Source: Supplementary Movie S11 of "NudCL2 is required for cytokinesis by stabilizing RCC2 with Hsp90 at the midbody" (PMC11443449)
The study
The authors study cell division in cultured human cells, mainly HEK-293, and test the protein NudCL2, the chaperone Hsp90 and RCC2 (regulator of chromosome condensation 2) by knockout, inhibitors, siRNA or induced degradation, with live imaging and staining of fixed cells.

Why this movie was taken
It belongs to a set of three (S9 to S11) filming cells given control siRNA or one of two siRNAs against RCC2. From the file order this is probably the second RCC2 siRNA (siRCC2-2); the file has no caption, so the exact siRNA is not certain. The cells are most likely HEK-293. Single panel, greyscale differential interference contrast (DIC), no fluorescent marker shown. Frames were taken every 5 min with a 40x oil objective at 37°C. The clock is hours:min and reads 02:00 in the last frame; none is visible in the first. For a similar experiment in the paper, 00:00 is the first frame with separating sister chromatids. No scale bar is visible.

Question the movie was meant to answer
How does a cell treated with siRNA against RCC2 go through division, and what is its state at the end of filming?

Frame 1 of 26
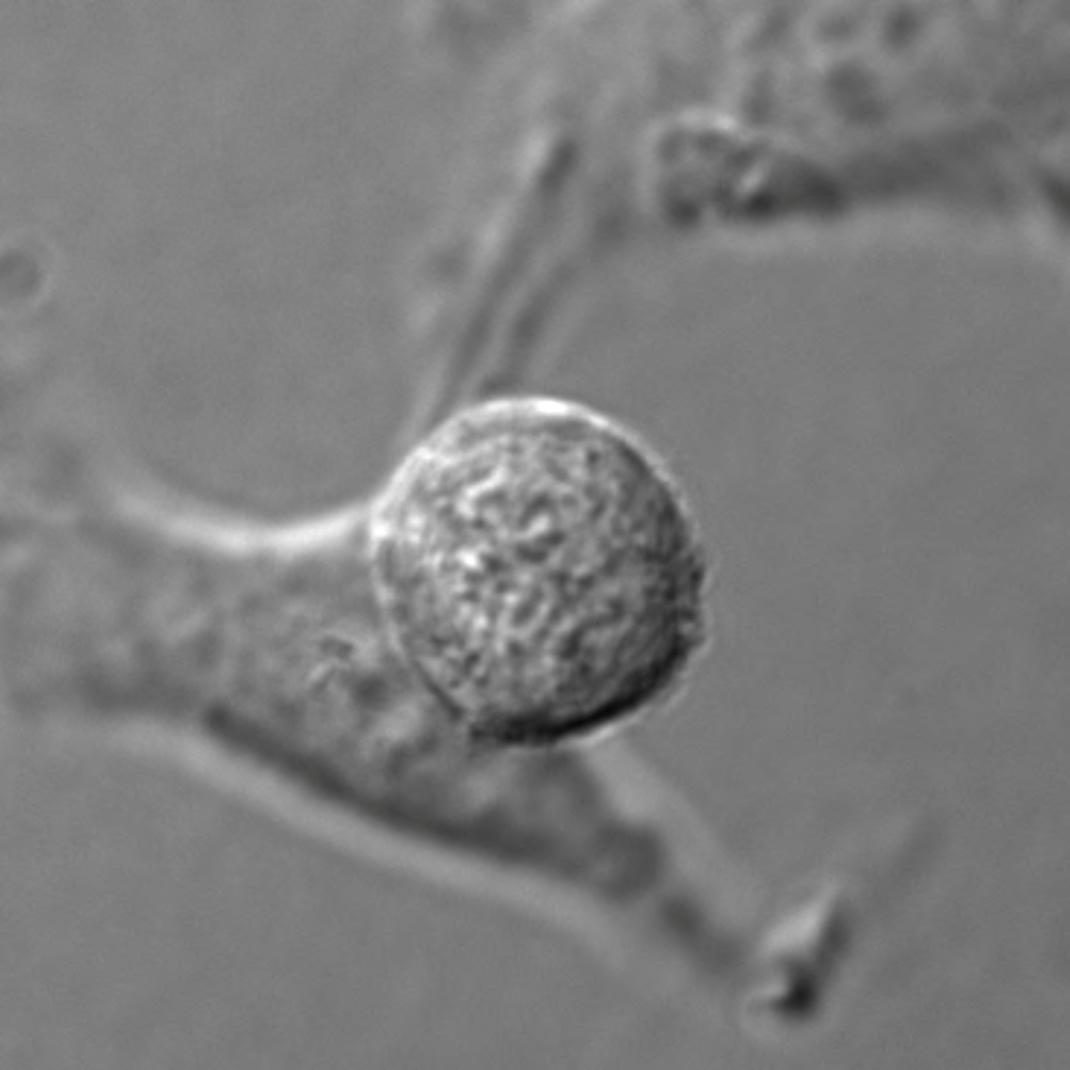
A human cultured cell, most likely HEK-293, has rounded up for mitosis. It sits as a taut sphere against flat, spread neighbours that appear to be in interphase. Rounding normally comes from weakened substrate adhesion, a contractile actomyosin cortex and raised internal pressure, which give the spindle room to align chromosomes. Once sister chromatids separate, spindle midzone signals direct RhoA to build an equatorial actomyosin ring. This ring pinches the cell until only an intercellular bridge remains, which ESCRT proteins later cut.

The experiment probes whether this sequence holds when RCC2 is depleted. In other work, RCC2 (also called TD-60) is found at centromeres and then at the midzone, and it has been linked to Aurora B and small GTPases, so either chromosome segregation or cytokinesis could suffer. How far the siRNA lowered RCC2 in this cell cannot be seen.

The cell has not begun to divide: its outline is circular, without elongation or furrow. Its interior is coarsely granular with no distinct nuclear envelope, which fits a cell past nuclear envelope breakdown. I cannot identify a metaphase plate in unlabelled DIC. If the final clock and 5-minute interval hold, this is about five minutes before anaphase, so probably metaphase.

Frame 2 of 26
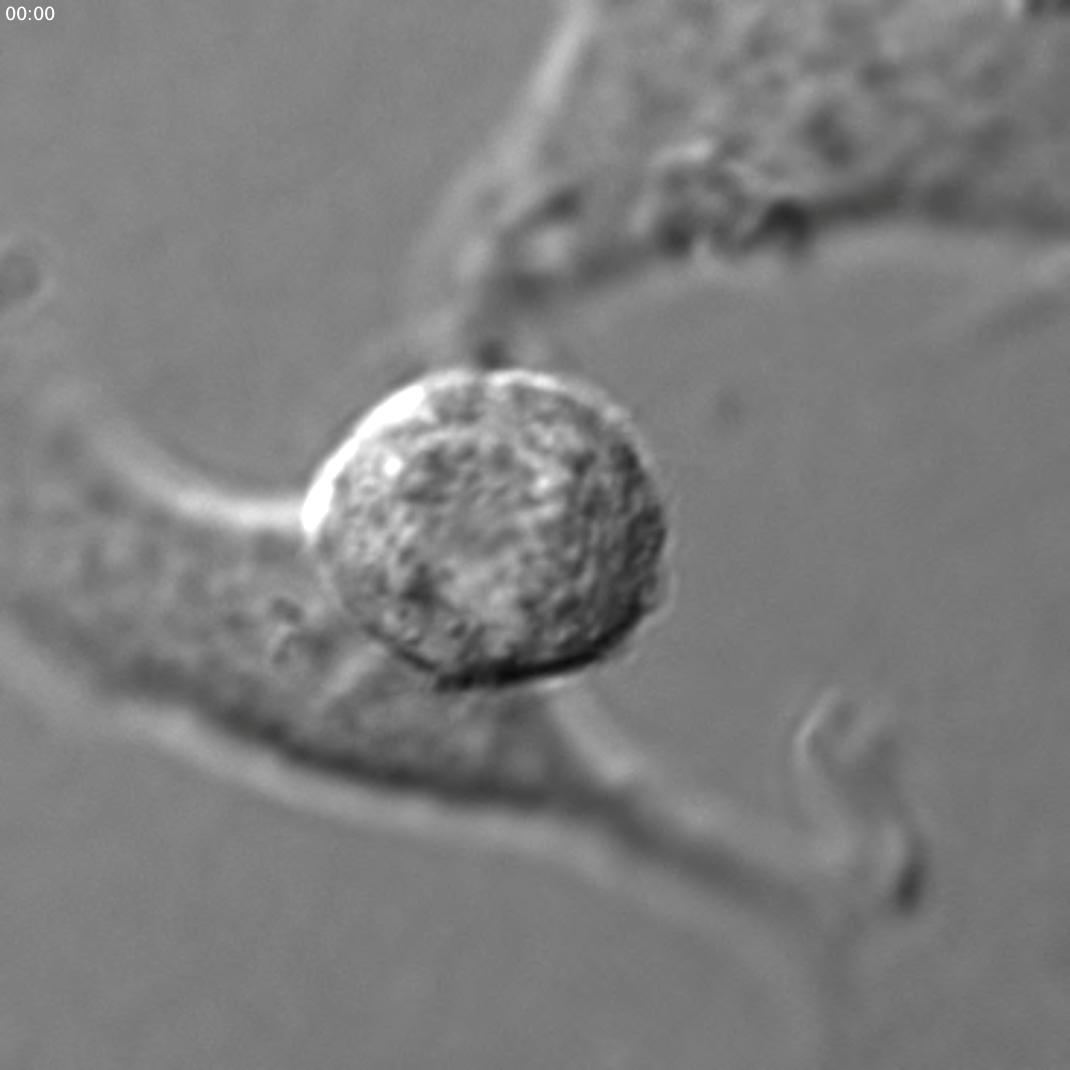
The cell is probably entering anaphase: the clock now reads 00:00, which the authors used in a similar experiment for the first frame with separating sister chromatids. Normally the anaphase-promoting complex by then has triggered destruction of securin and cyclin B. Separase then cuts cohesin, and falling Cdk1 activity lets the spindle elongate and build a midzone.

The cell fits this early stage. It has gone from nearly circular to slightly oval, and a smoother patch has appeared within its granular cytoplasm, probably spindle territory that excludes organelles. I cannot resolve two chromatid sets, and a change in focus or cell tilt could contribute to both differences.

No equatorial furrow has formed, as expected if the RhoA-driven contractile ring is only about to assemble. If this timing is right, any RCC2 loss has not blocked anaphase onset in this cell; whether segregation is accurate or cytokinesis will succeed remains open.

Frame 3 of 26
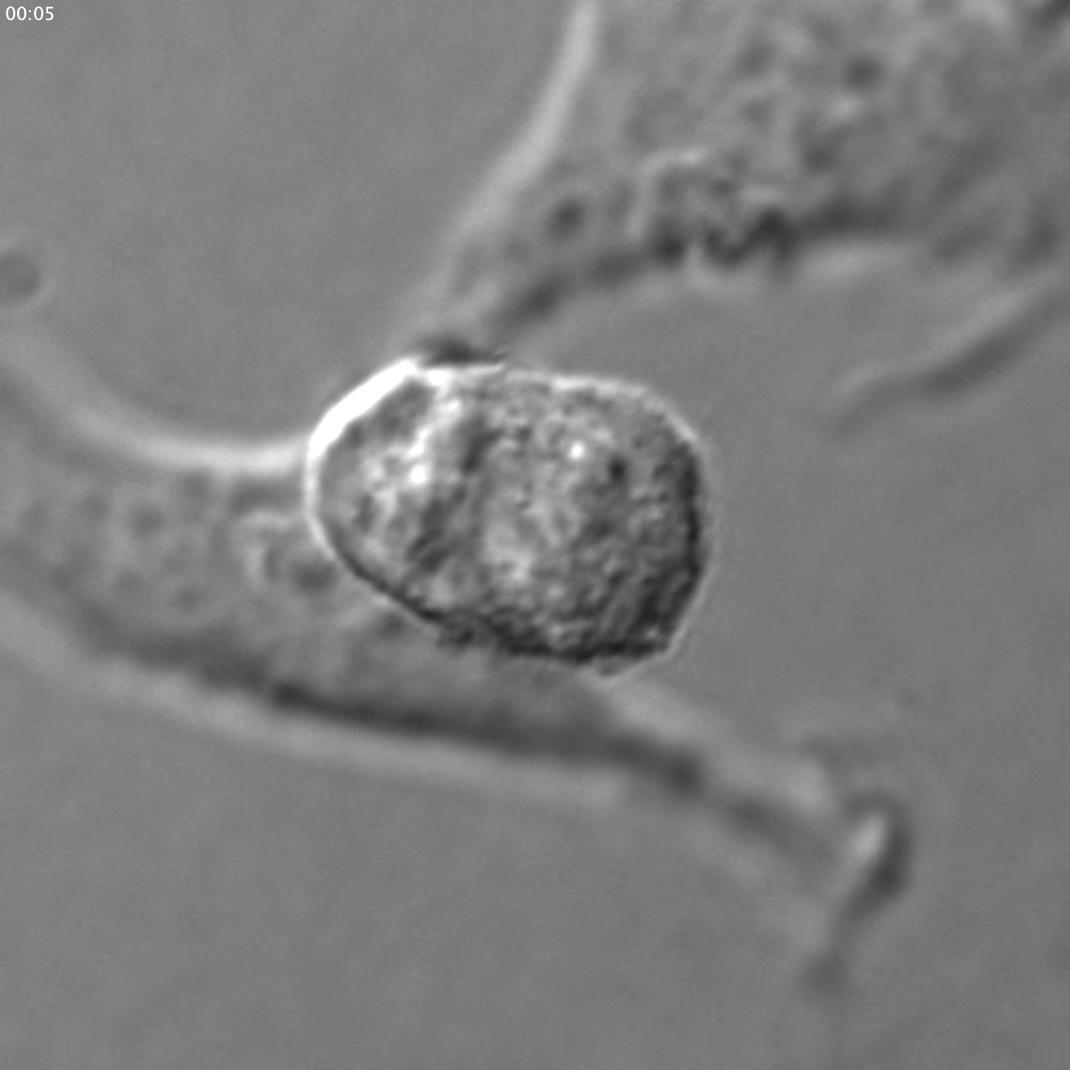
The cell is now elongating through anaphase, which supports the earlier reading that chromatids began separating around 00:00. In five minutes it has lengthened modestly along one axis and its flanks have flattened. This would fit anaphase B, when antiparallel midzone microtubules slide apart and push the poles outward while the polar cortex relaxes and yields.

A band now crosses the cell's narrower end, roughly perpendicular to the long axis, with finer-textured cytoplasm on its inner side. It is probably one chromatid set travelling poleward, with the midzone beginning beside it. I cannot resolve a matching set in the broader end, so equal segregation is not shown. The lopsided outline may reflect tilt or contact with the neighbour rather than a spindle fault.

The flattened flanks may mark early equatorial contraction, but no clear furrow has formed. Any RCC2 loss has not stopped anaphase elongation here; cytokinesis is still untested.

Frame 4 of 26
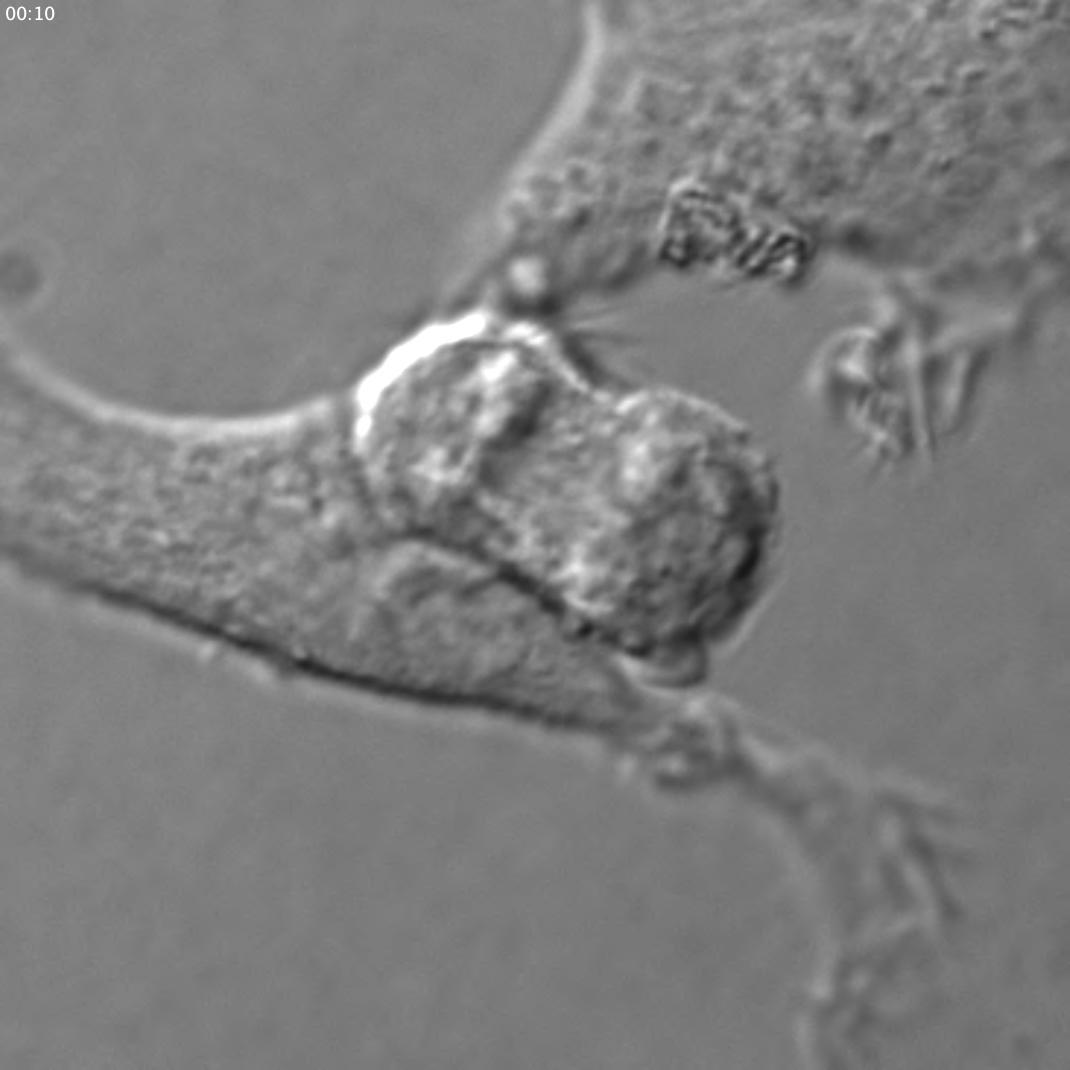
The cell has started cytokinesis: a contractile ring is probably drawing in its equator, and the outline has become two-lobed within five minutes. The indentation is clear on the free side but shallow where the cell lies against its spread neighbour. Contact there may resist inward movement, although ring assembly can also begin unevenly.

The band in the smaller lobe is now sharper, and a fainter, roughly parallel ridge has appeared in the other lobe. Finer-textured cytoplasm lies between them, where the midzone should be. These are probably the two separated chromatid sets, the second of which I could not resolve before; a focal shift helps reveal them, and lagging chromatin cannot be excluded.

A small rounded bulge at the larger lobe's margin is probably a bleb, where cortical contraction raises pressure and membrane yields. Such blebs are common in normal anaphase and may relieve polar pressure.

Any RCC2 loss has not prevented furrow initiation here; complete ingression and abscission remain untested.

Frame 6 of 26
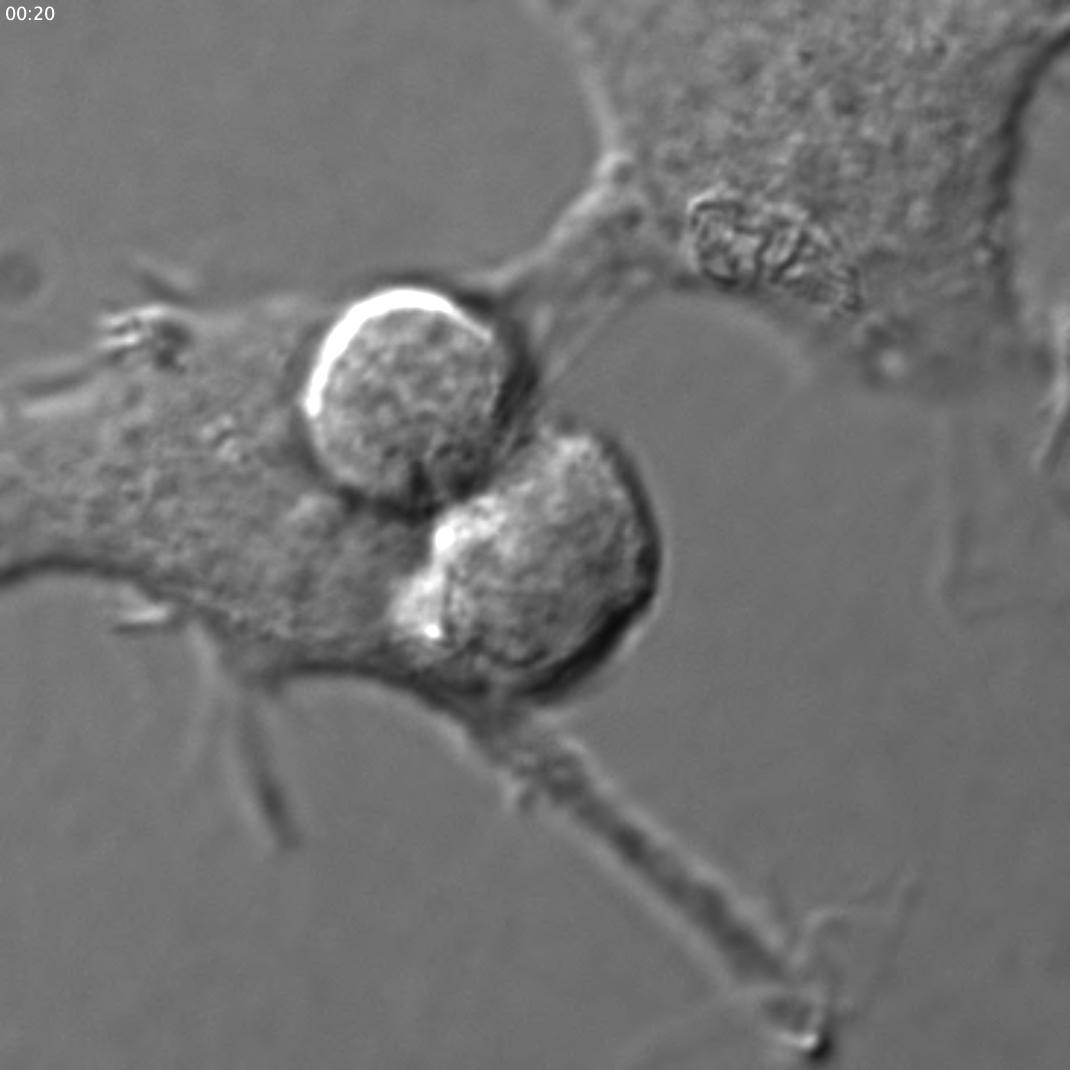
The contractile ring has driven the furrow most or all of the way in, and the cell is now two rounded daughters meeting at a narrow contact. Most of this took only the five minutes to 00:15, a normal pace for actomyosin ingression in human cells. Any RCC2 loss therefore has not stopped the furrow from closing down here.

At 00:15 the smaller daughter pushed out a large polar bleb, and by 00:20 it was gone, while the earlier bleb on its sister had already disappeared. Probably the cortex reassembled beneath the membrane and pulled each bleb back. The larger daughter has since grown an uneven margin where it lies against the spread neighbour, which may be new blebbing or the first respreading.

I can no longer make out the chromatid bands, so nuclear reassembly cannot be judged. The daughters' close contact hides any intercellular bridge. Normally one persists at this stage, and the furrow could still regress, so abscission remains untested.

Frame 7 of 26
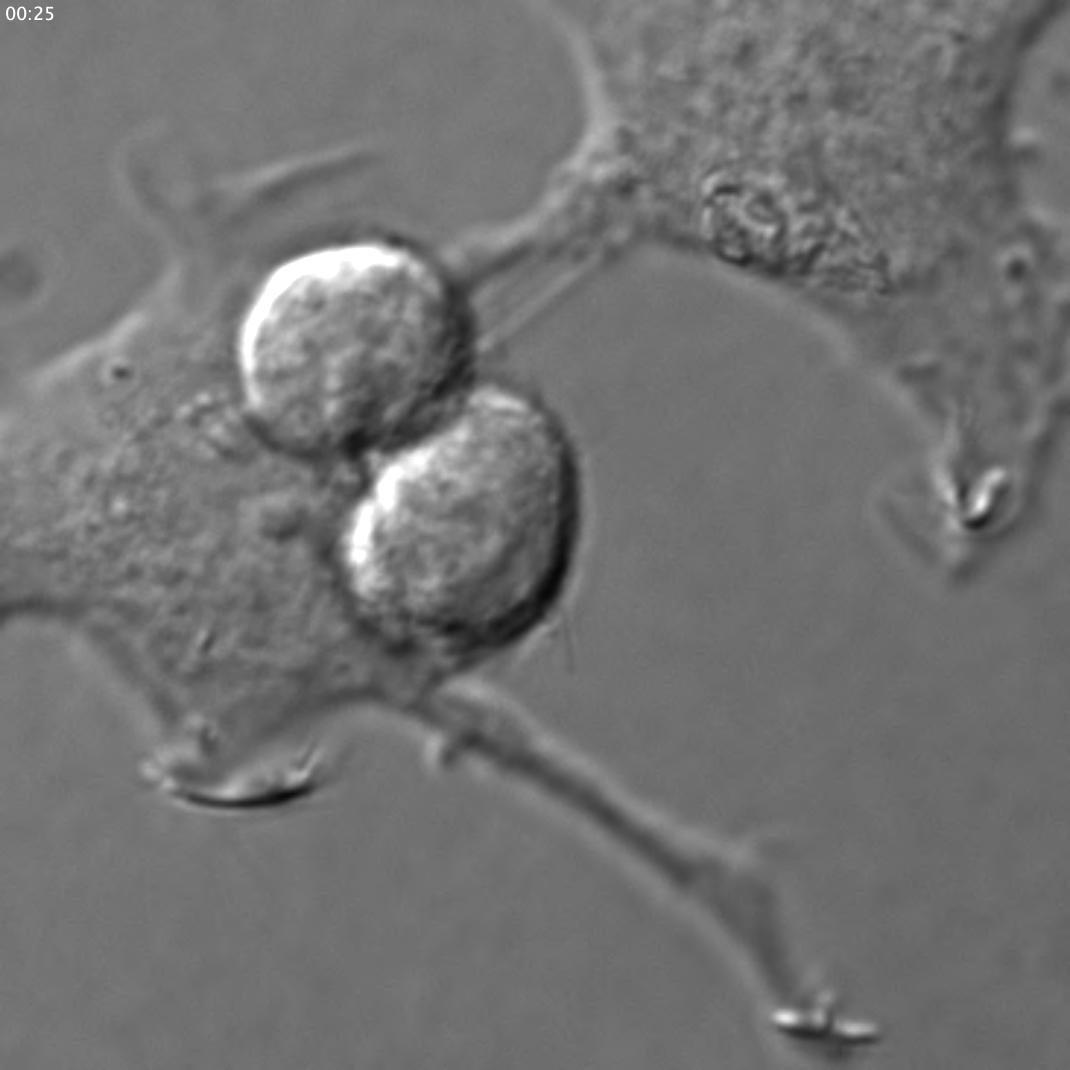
The daughters are holding their separation: both stay rounded with the furrow closed and no sign of regression five minutes on. The larger daughter has lost the uneven margin beside the spread neighbour and is now smoothly domed. This favours a bleb that its cortex pulled back over early respreading, the other option I raised. The polar blebbing has therefore quietened, probably as the cortex regains even tension after ring constriction.

The pair has shifted together with the body of the spread neighbour, while the tip of that neighbour's long process stayed nearly in place. The daughters are probably being carried or pulled by its movement, since it is also ruffling at a new leading edge. Their staying paired fits an intact bridge, but adhesion would look the same.

Neither a bridge nor re-formed nuclei can be resolved, so any effect of RCC2 loss on abscission or nuclear reassembly remains open.

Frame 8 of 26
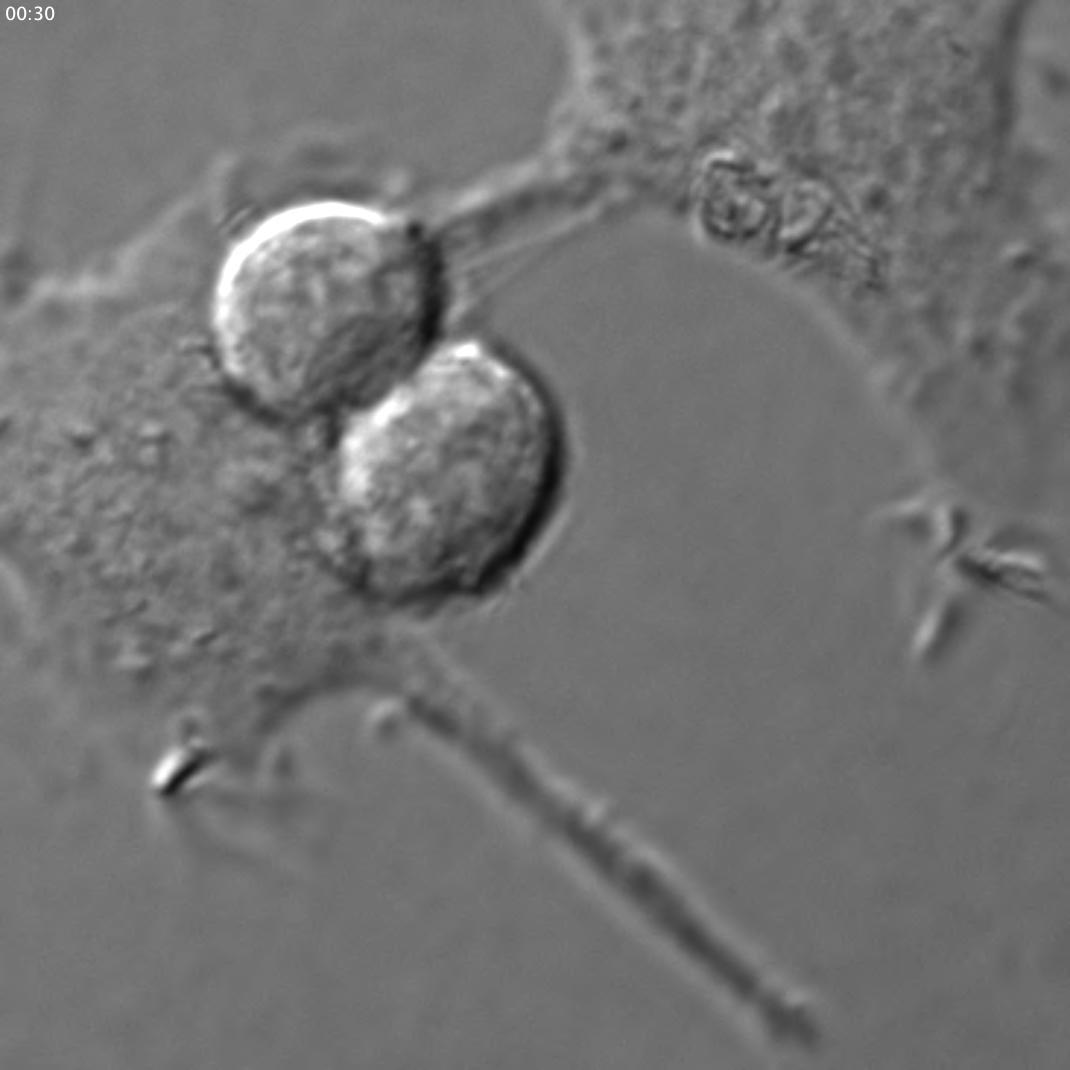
The daughters remain fully rounded and separate 30 minutes after the presumed anaphase onset, so the furrow is still holding and neither cell has begun to respread. Their cortices are probably still tense and their substrate adhesions not yet rebuilt. In the companion film of a normally dividing cell, probably the control, one daughter has already flattened by this time and a drawn-out bridge is visible. This pair is therefore slower to respread than that cell, but that cell never rounded up as fully and kept more attachments, so the difference need not come from RCC2 loss.

The smaller daughter now has a finer-textured, lens-shaped area facing its sister. It could be a nucleus re-forming as chromatin decondenses, or simply organelle-poor cytoplasm; without a clear envelope or nucleoli I cannot decide. The cleft between the daughters still hides any bridge.

The spread neighbour has again moved with the pair, extending a broad lamella past the smaller daughter. Its opposite ruffle has shrunk to a small fold, so that protrusion was not a lasting leading edge. Its long process has thinned and straightened, and its tip has lost most of its ruffles, as expected of a trailing process under tension. This strengthens the idea that the daughters are passively carried, and abscission remains untested.

